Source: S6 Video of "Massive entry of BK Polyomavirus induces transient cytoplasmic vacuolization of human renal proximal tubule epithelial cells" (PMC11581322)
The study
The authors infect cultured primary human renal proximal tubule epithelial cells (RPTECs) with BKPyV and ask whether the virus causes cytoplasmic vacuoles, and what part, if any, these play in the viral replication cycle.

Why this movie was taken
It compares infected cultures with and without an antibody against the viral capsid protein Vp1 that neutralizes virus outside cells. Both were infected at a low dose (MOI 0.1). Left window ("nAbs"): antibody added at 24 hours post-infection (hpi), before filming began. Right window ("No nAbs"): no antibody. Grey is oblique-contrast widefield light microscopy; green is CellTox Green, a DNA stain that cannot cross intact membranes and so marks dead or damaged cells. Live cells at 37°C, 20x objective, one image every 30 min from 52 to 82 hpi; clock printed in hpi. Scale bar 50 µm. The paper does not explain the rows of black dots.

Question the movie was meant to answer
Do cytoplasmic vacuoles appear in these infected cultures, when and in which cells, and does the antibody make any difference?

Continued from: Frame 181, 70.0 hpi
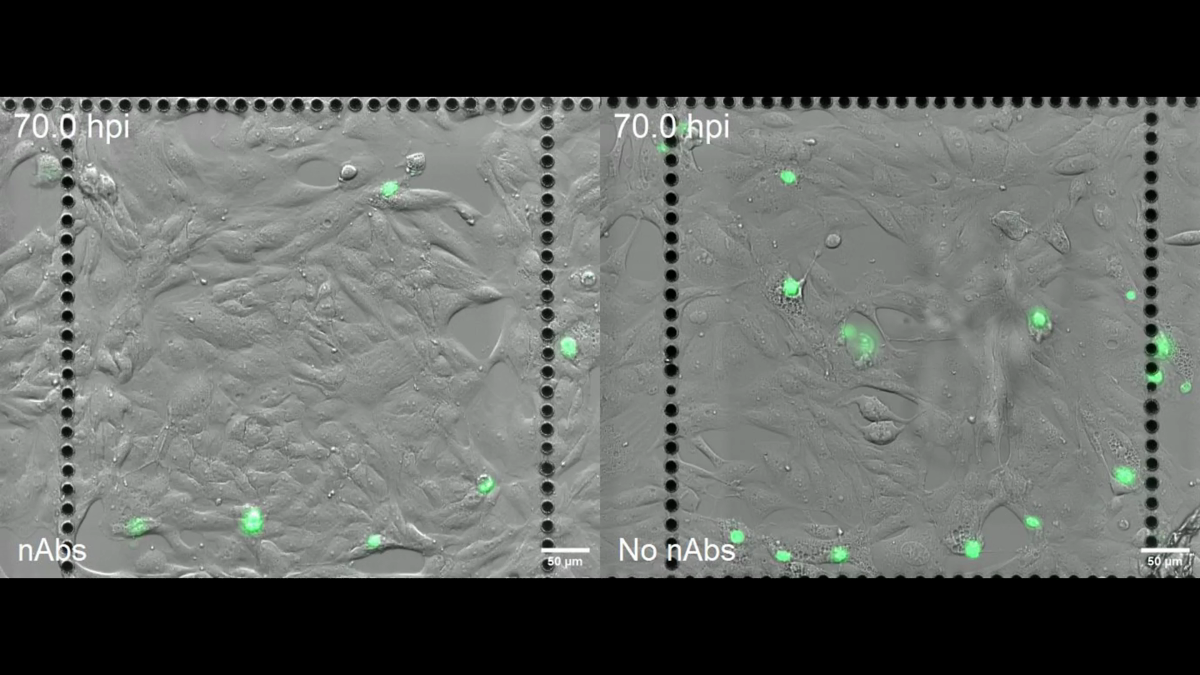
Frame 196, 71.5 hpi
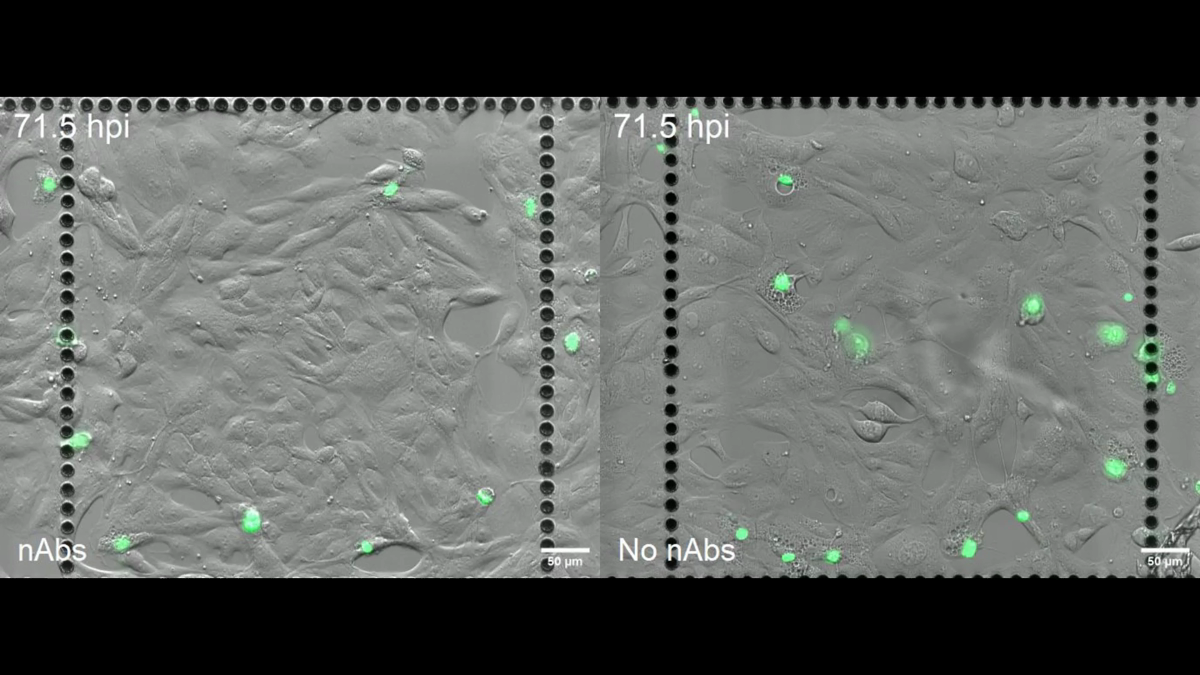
Antibody does not stop cells from dying: with it, cell membranes fail at a new site by the right-hand dot row by 70.5 hpi and at two by the left row by 71.0–71.5, one faint. It does not abolish vesicles either. Beside the lower-edge cell that stained at 69.0, clustered round vesicles appear from 71.0, and coarse vesicles adjoin the bright nucleus of the granular cell outside the left row. The clusters are small, and whether they belong to corpses or neighbours is unclear, but I cannot call that culture vacuole-free. The upper rounded cell elongates from 70.5 and respreads, so it did not detach; I cannot resolve daughters.

Without antibody, a flat cell near the foamy cells by the right row goes from dye-free at 71.0 to a large, stained nucleus at 71.5, with no foam beforehand. This abrupt leak fits lysis after replication and again separates death from vacuolation. The tethered ball respreads by 70.5. Foamy cytoplasm lower down contracts and breaks up against its dye-filled nucleus, so here the corpse itself may be vacuolated. A single large blister on the upper dead cell is probably membrane swelling after death rather than this vacuolation. The peeled strand swings obliquely by 70.5, probably because an anchor gave way.

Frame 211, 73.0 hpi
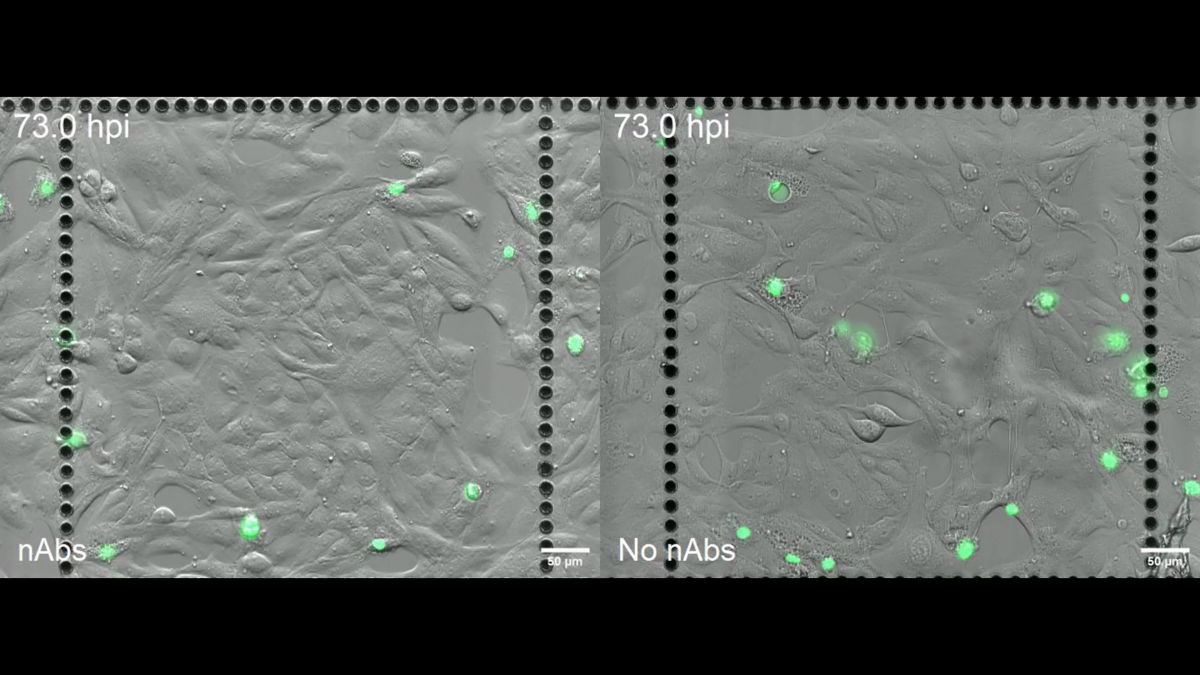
Without antibody, vacuolated cytoplasm and dye-filled nuclei come apart in two places. In the upper foamy pair, the vesicles now spread to one side of the dead nucleus instead of around it. Near the lower part of the right dot row, the dead nucleus becomes more compact and a shrinking foamy body sits beside it by 73.0 hpi. This favours a vacuolated neighbour over the vacuolated corpse I suggested last time, though a corpse tearing apart could look similar. The cell beyond that row stays spread, crowded with sharp vacuoles and without an evident dye-filled nucleus of its own, so stable vacuolation continues. The peeled strand flattens while gaps below it widen, probably as tension redistributes.

With antibody, a small nucleus stains near the right row by 72.5 and another at the far left edge by 73.0. Vesicles persist beside the lower-edge corpse, so limited vacuolation or slow breakdown of its cytoplasm continues there. Cells withdraw from the right-hand gap, which lengthens. Death and retraction thus continue without a broadly foamy cell, while rounded cells near the lower edge may be dividing.

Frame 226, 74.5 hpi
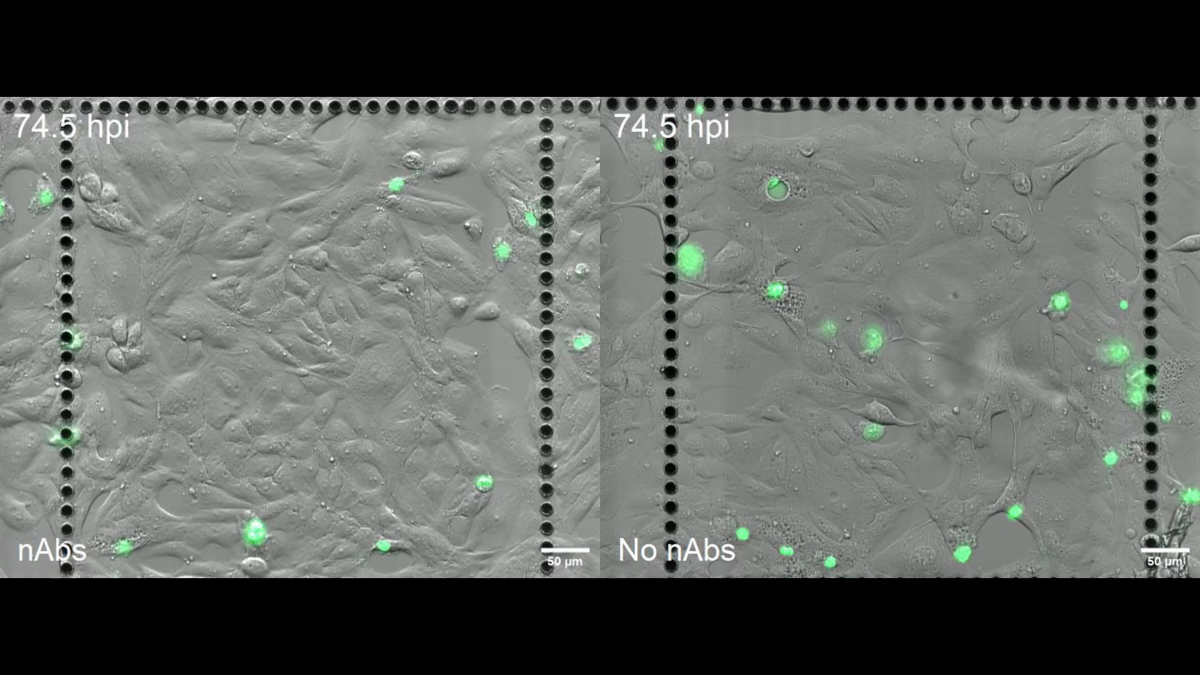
Without antibody, two more cells lose membrane integrity between 74.0 and 74.5 hpi, neither foamy beforehand. Near the left dot row, a flat cell with a prominent oval nucleus gives way to a large, intense CellTox signal, while the surrounding sheet opens and a dye-free neighbour draws in. Such sudden leakage from a spread cell fits lytic death, though blur exaggerates the nucleus's size. Farther inside, one of two closely paired, contracted cells admits dye while its partner stays sealed, so cells in contact need not die together.

Vacuolation follows a slower course. The foam below the upper-left dye-filled nucleus keeps its honeycomb of sharp vacuoles, in what is probably still the neighbour that showed its own sealed nucleus around 62.5. Similar foam persists beside the blistered corpse above, so that blister and vacuolation do occur close together there; whose cytoplasm that second patch is remains uncertain. Stable vacuoles fit swollen endosomes or lysosomes.

With antibody, I see no clear new death. Cells near the left row gather into a rounded, dye-free cluster, and one rounded cell by the right gap becomes two, probably by division. Large foamy patches remain absent there, though the vesicles by the lower-edge corpse persist.

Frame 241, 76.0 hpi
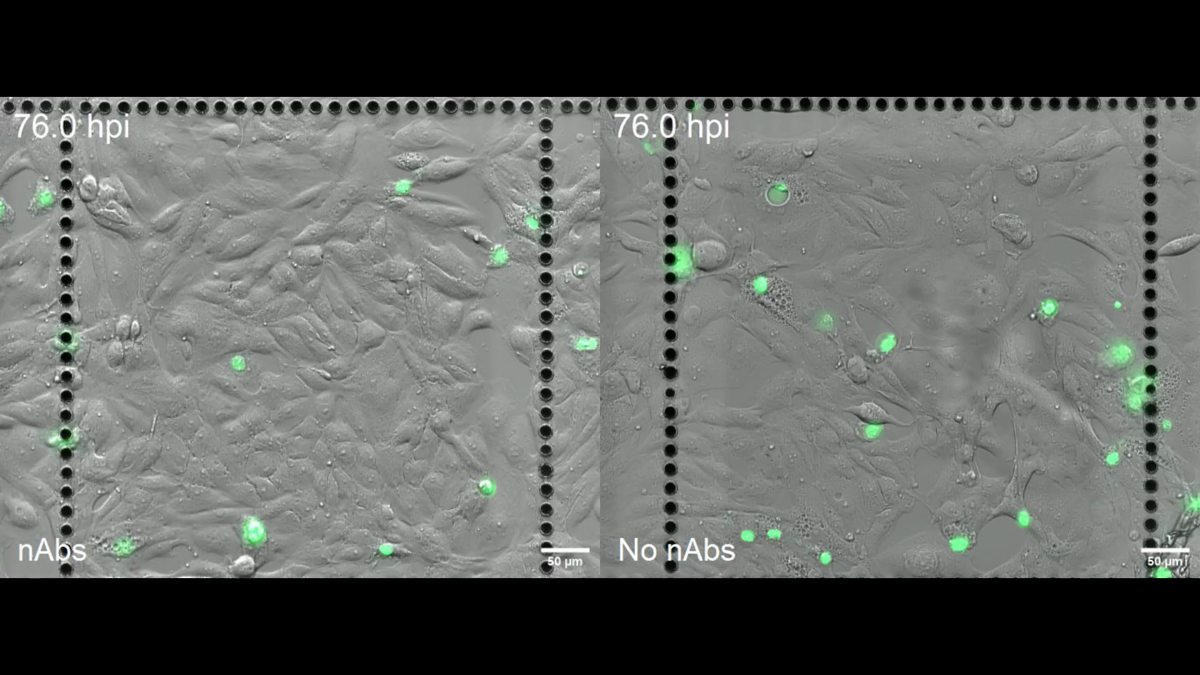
Without antibody, a vacuolated cell and its corpse continue to part. The dye-filled nucleus at the upper left moves to the foam's edge while the vacuoles beside it become larger and sharper, and no second stained nucleus appears within them. Continued enlargement favours a living, vacuolated neighbour, probably with swollen endosomes or lysosomes. Virus shed by the dead cell would explain this, but debris uptake could too.

Dead cells' nuclei also condense: two broad, dim ones, including that of the contracted pair, become compact and bright by 75.0–75.5 hpi, while the partner stays sealed. The large nucleus by the left row shrinks as well, by about a quarter in 1.5 hours. Nearby, a cell retracts by 75.5 and by 76.0 has become a rounded body beside a blebbing one, both dye-free. That could be a dividing cell with a blebbing surface or the start of apoptosis.

With antibody, a nucleus inside the intact sheet stains abruptly by 76.0, with no foam beforehand, so death again needs no vacuolation. The vesicles beside the lower-left corpse become fewer but larger and rounder, as merging vacuoles would, so limited vacuolation may occur despite antibody.

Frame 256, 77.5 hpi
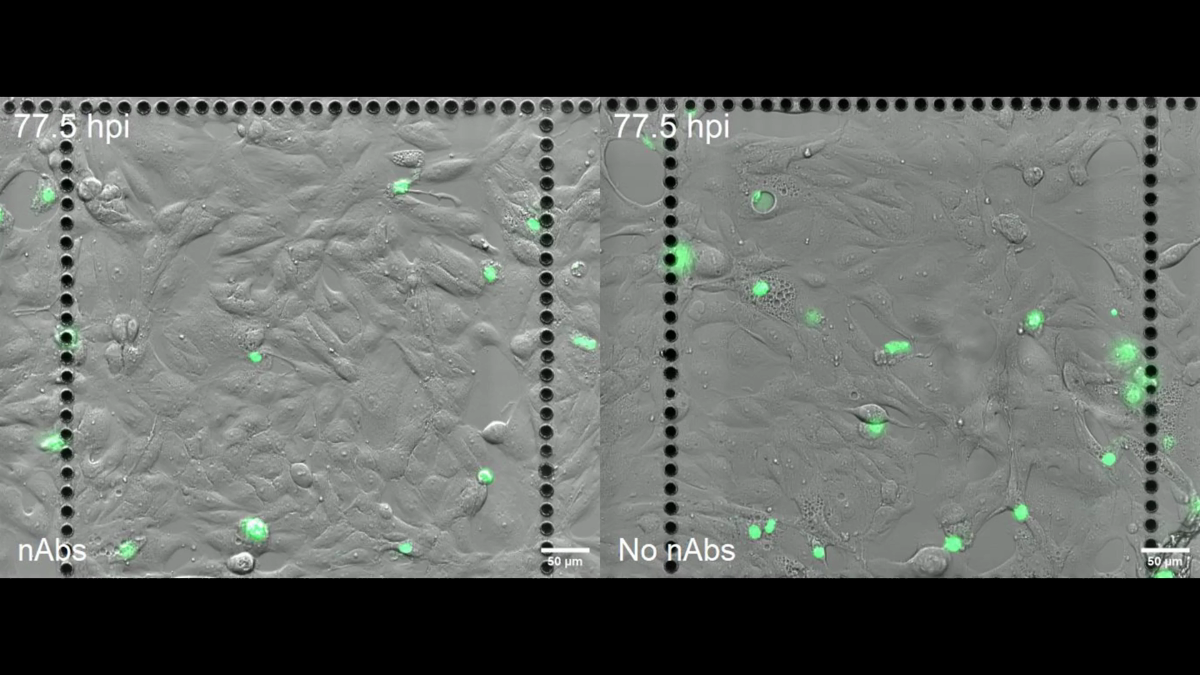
Membrane failure pauses: I see no clear new CellTox-positive nucleus in either culture over these 90 minutes. Since deaths are few and irregular, this is probably chance.

Without antibody, vacuolation persists and probably spreads. The upper-left foam keeps its sharp vacuoles beside the compact dead nucleus, and a vesicular patch becomes clearer near the corpses at the lower edge, again suiting local virus transfer or debris uptake. The sealed cell touching its dead partner still excludes dye. At the lower edge, a flat cell with a very large, mottled nucleus, about 30 by 24 µm, retracts by 77.0 hpi and rounds up by 77.5 beside an older corpse, still dye-free. Such a nucleus suggests late infection. By 76.5 the blebbing pair seen at 76.0 is gone with no dye signal, so it probably divided and respread. The peeled strand loses its oblique branch and realigns, while a gap opens beyond the left dot row by 77.0.

With antibody, the newly dead nucleus condenses by 76.5–77.0, and a dye-free cell beside it becomes vesicular by 77.0, within about an hour of that death. Beside the lower-left corpse, a few large round vacuoles remain. A cell at the right gap retracts into a dye-free ball. Some cells near the right-hand corpses look granular, but no large foam develops.

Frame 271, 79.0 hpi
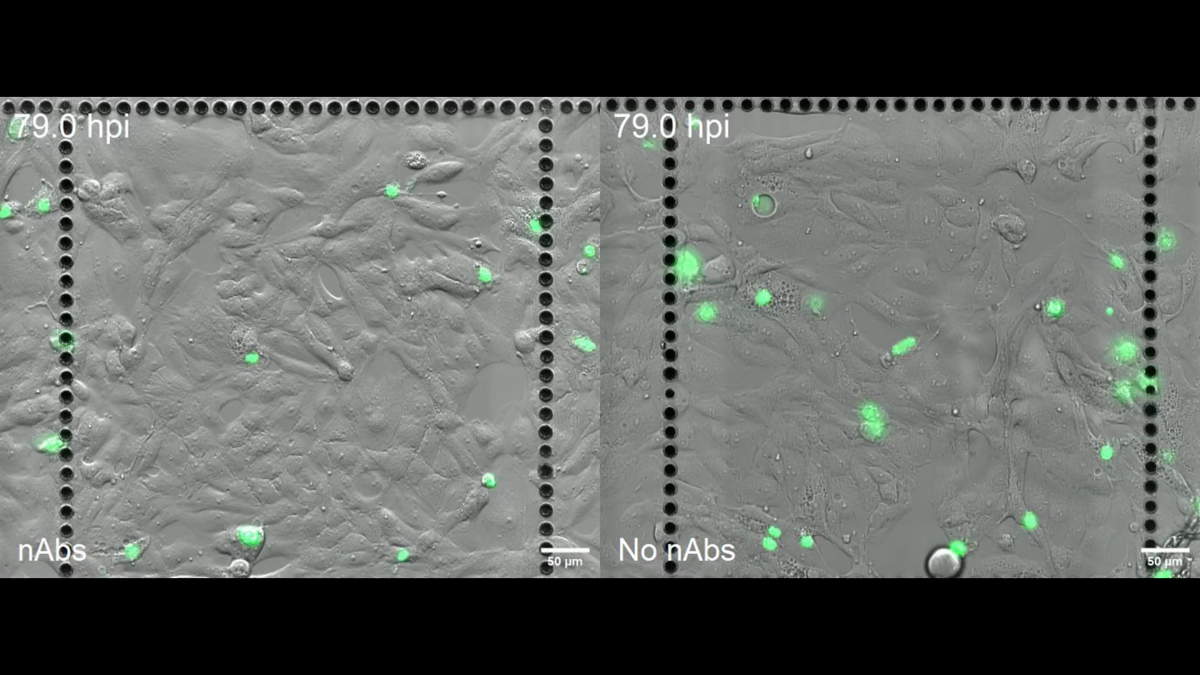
Cell lysis resumes without antibody, and one cell shows its sequence clearly. Near the left dot row, a flat cell with a large, bean-shaped nucleus stays sealed through 78.0 hpi. CellTox fills that nucleus dimly at 78.5, when it has become round and smooth, and by 79.0 it is brighter and uneven without clearly shrinking. The membrane therefore fails while the nucleus is still whole, with no foam or blebbing beforehand, which favours lytic necrosis. The sealed partner of the contracted pair also leaks by 79.0, about 4.5 hours after its neighbour. Other nuclei stain around the right row by 78.0–78.5, and by 79.0 faint vesicles already appear in cells there, about an hour after the first of them leaked.

At the lower edge, the rounded cell with the very large nucleus blebs by 78.5 and by 79.0 has become a swollen sphere over 30 µm across, still excluding dye. This cell is dying by a slower, contractile route than the flat one.

The upper-left foam persists, with vesicles now on both sides of the dead nucleus. With antibody, the ball at the right gap becomes a dye-free cluster by 78.0 and respreads by 79.0, probably having divided. Membranes fail near two edges. Beside the central corpse, the dye-free cell keeps its vacuoles around a domed, unstained nucleus, so limited vacuolation occurs there despite antibody; no large foam develops.

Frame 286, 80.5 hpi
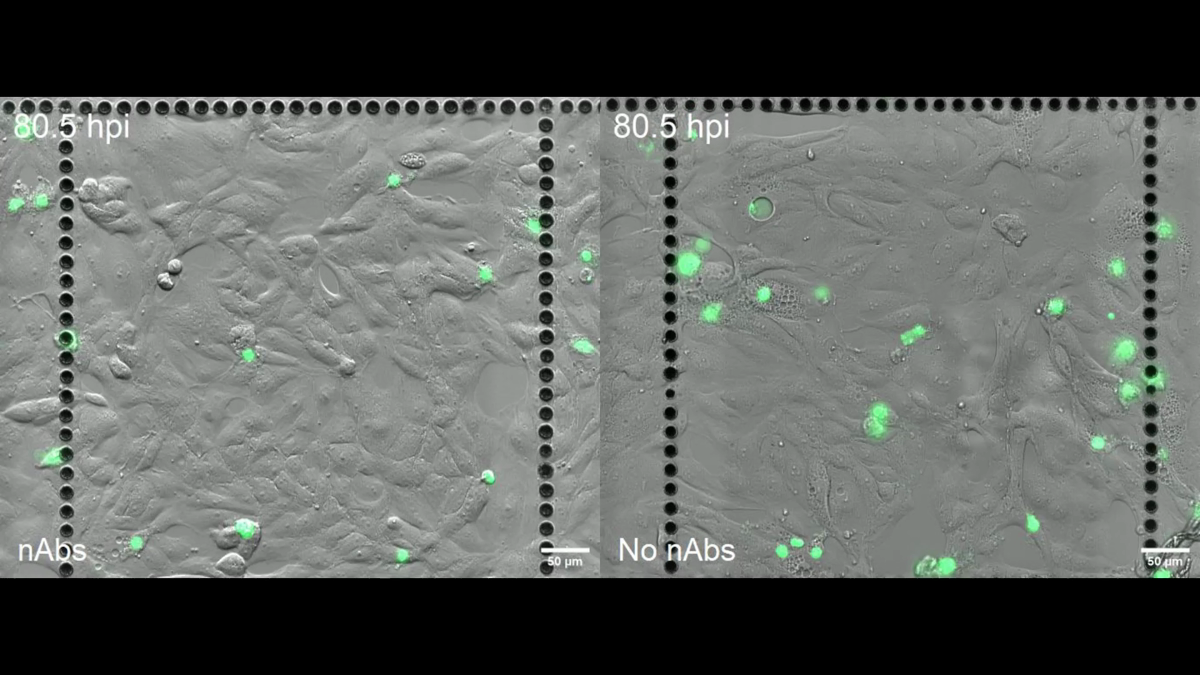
Without antibody, a cell completes a slow death at the lower edge. The swollen, dye-free sphere breaks into several round blebs by 79.5 hpi, and by 80.0 these collapse and CellTox fills a lobed mass of DNA. Retraction, rounding, blebbing and leakage thus take about three hours in a cell that earlier had a very large nucleus, so blebbing before leakage need not mean an uninfected bystander. No foam preceded it.

Vacuolation spreads around recent deaths. By the upper right row, vesicles enlarge from 79.5 in cells on both sides of the nucleus that stained at 78.0, and neither cell has a stained nucleus of its own. A dye-free cell beside the large left-row nucleus acquires a few dark vacuoles by 80.5. The lower foamy cell draws into a narrower, elongated body between 79.5 and 80.5, its vacuoles still sharp, and the upper-left foam keeps its honeycomb. Local virus transfer would predict this pattern, though debris uptake still fits. A smooth, dye-filled blister emerges beside the large left-row nucleus at 79.5, probably DNA escaping as the dead nucleus ruptures.

With antibody, no new nucleus clearly stains, and a rounded pair at 80.5 suggests division. The vacuolated cell beside the central corpse contracts but keeps its vacuoles and excludes dye; large foam remains absent.

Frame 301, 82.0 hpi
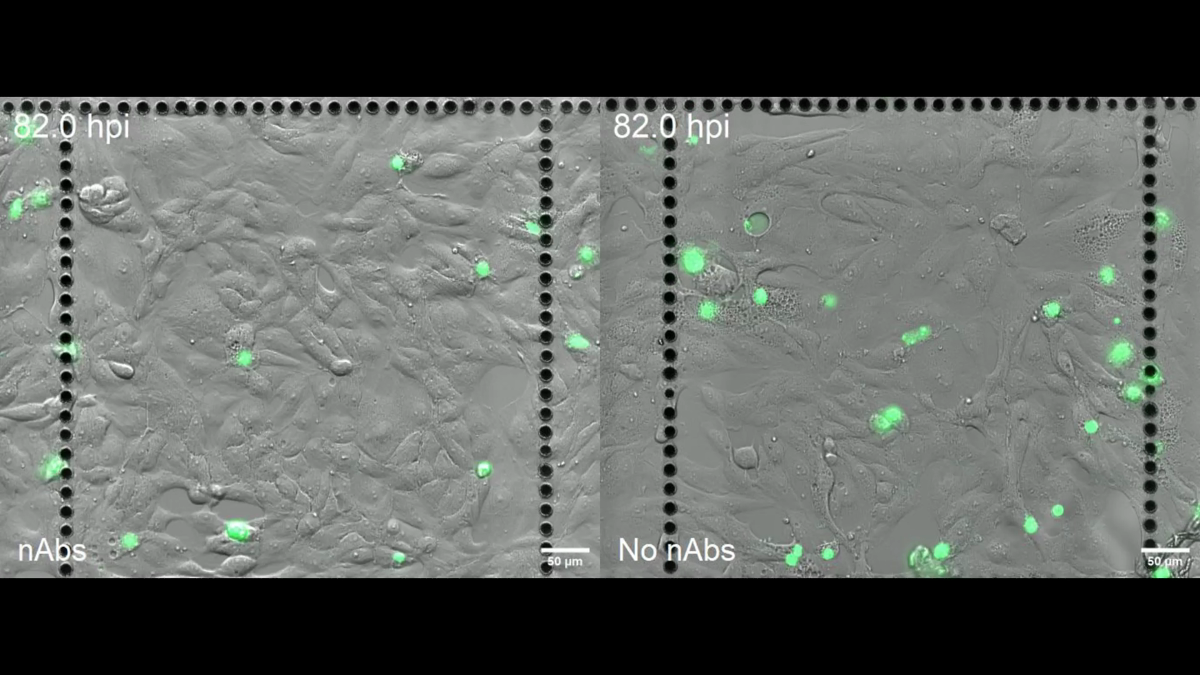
Vacuolation is still spreading without antibody as filming ends. By the upper right dot row, a faint vesicular patch resolves into broad cytoplasm crowded with sharp vacuoles, lying near dead cells but with no CellTox-filled nucleus of its own. Vesicles also multiply around the left-row corpses and in the dye-free cell between them. The upper-left foam persists. Lower down, a flat, foam-free cell's nucleus stains between 81.0 and 81.5 hpi, already small and round, so death and vacuolation again follow separate courses.

With antibody, the rounded pair respreads by 81.0, supporting division, and no new nucleus clearly stains. The dye-free cell beside the central corpse still holds vacuoles, about five hours after they appeared, and a few large round ones persist by the lower-left corpse; a small vesicular body beside the upper corpse contracts against it by 82.0. Some of this may be degenerating cytoplasm, but at the central corpse a separate living cell is more likely.

Cells die in both cultures. Broad, lasting foam appears only without antibody, from about 56.5–61.0 hpi and usually near corpses; with antibody vacuolation is reduced but not abolished. Extracellular virus entering neighbours probably drives it, although the movie identifies neither infected cells nor vacuole contents, and each condition is one field.

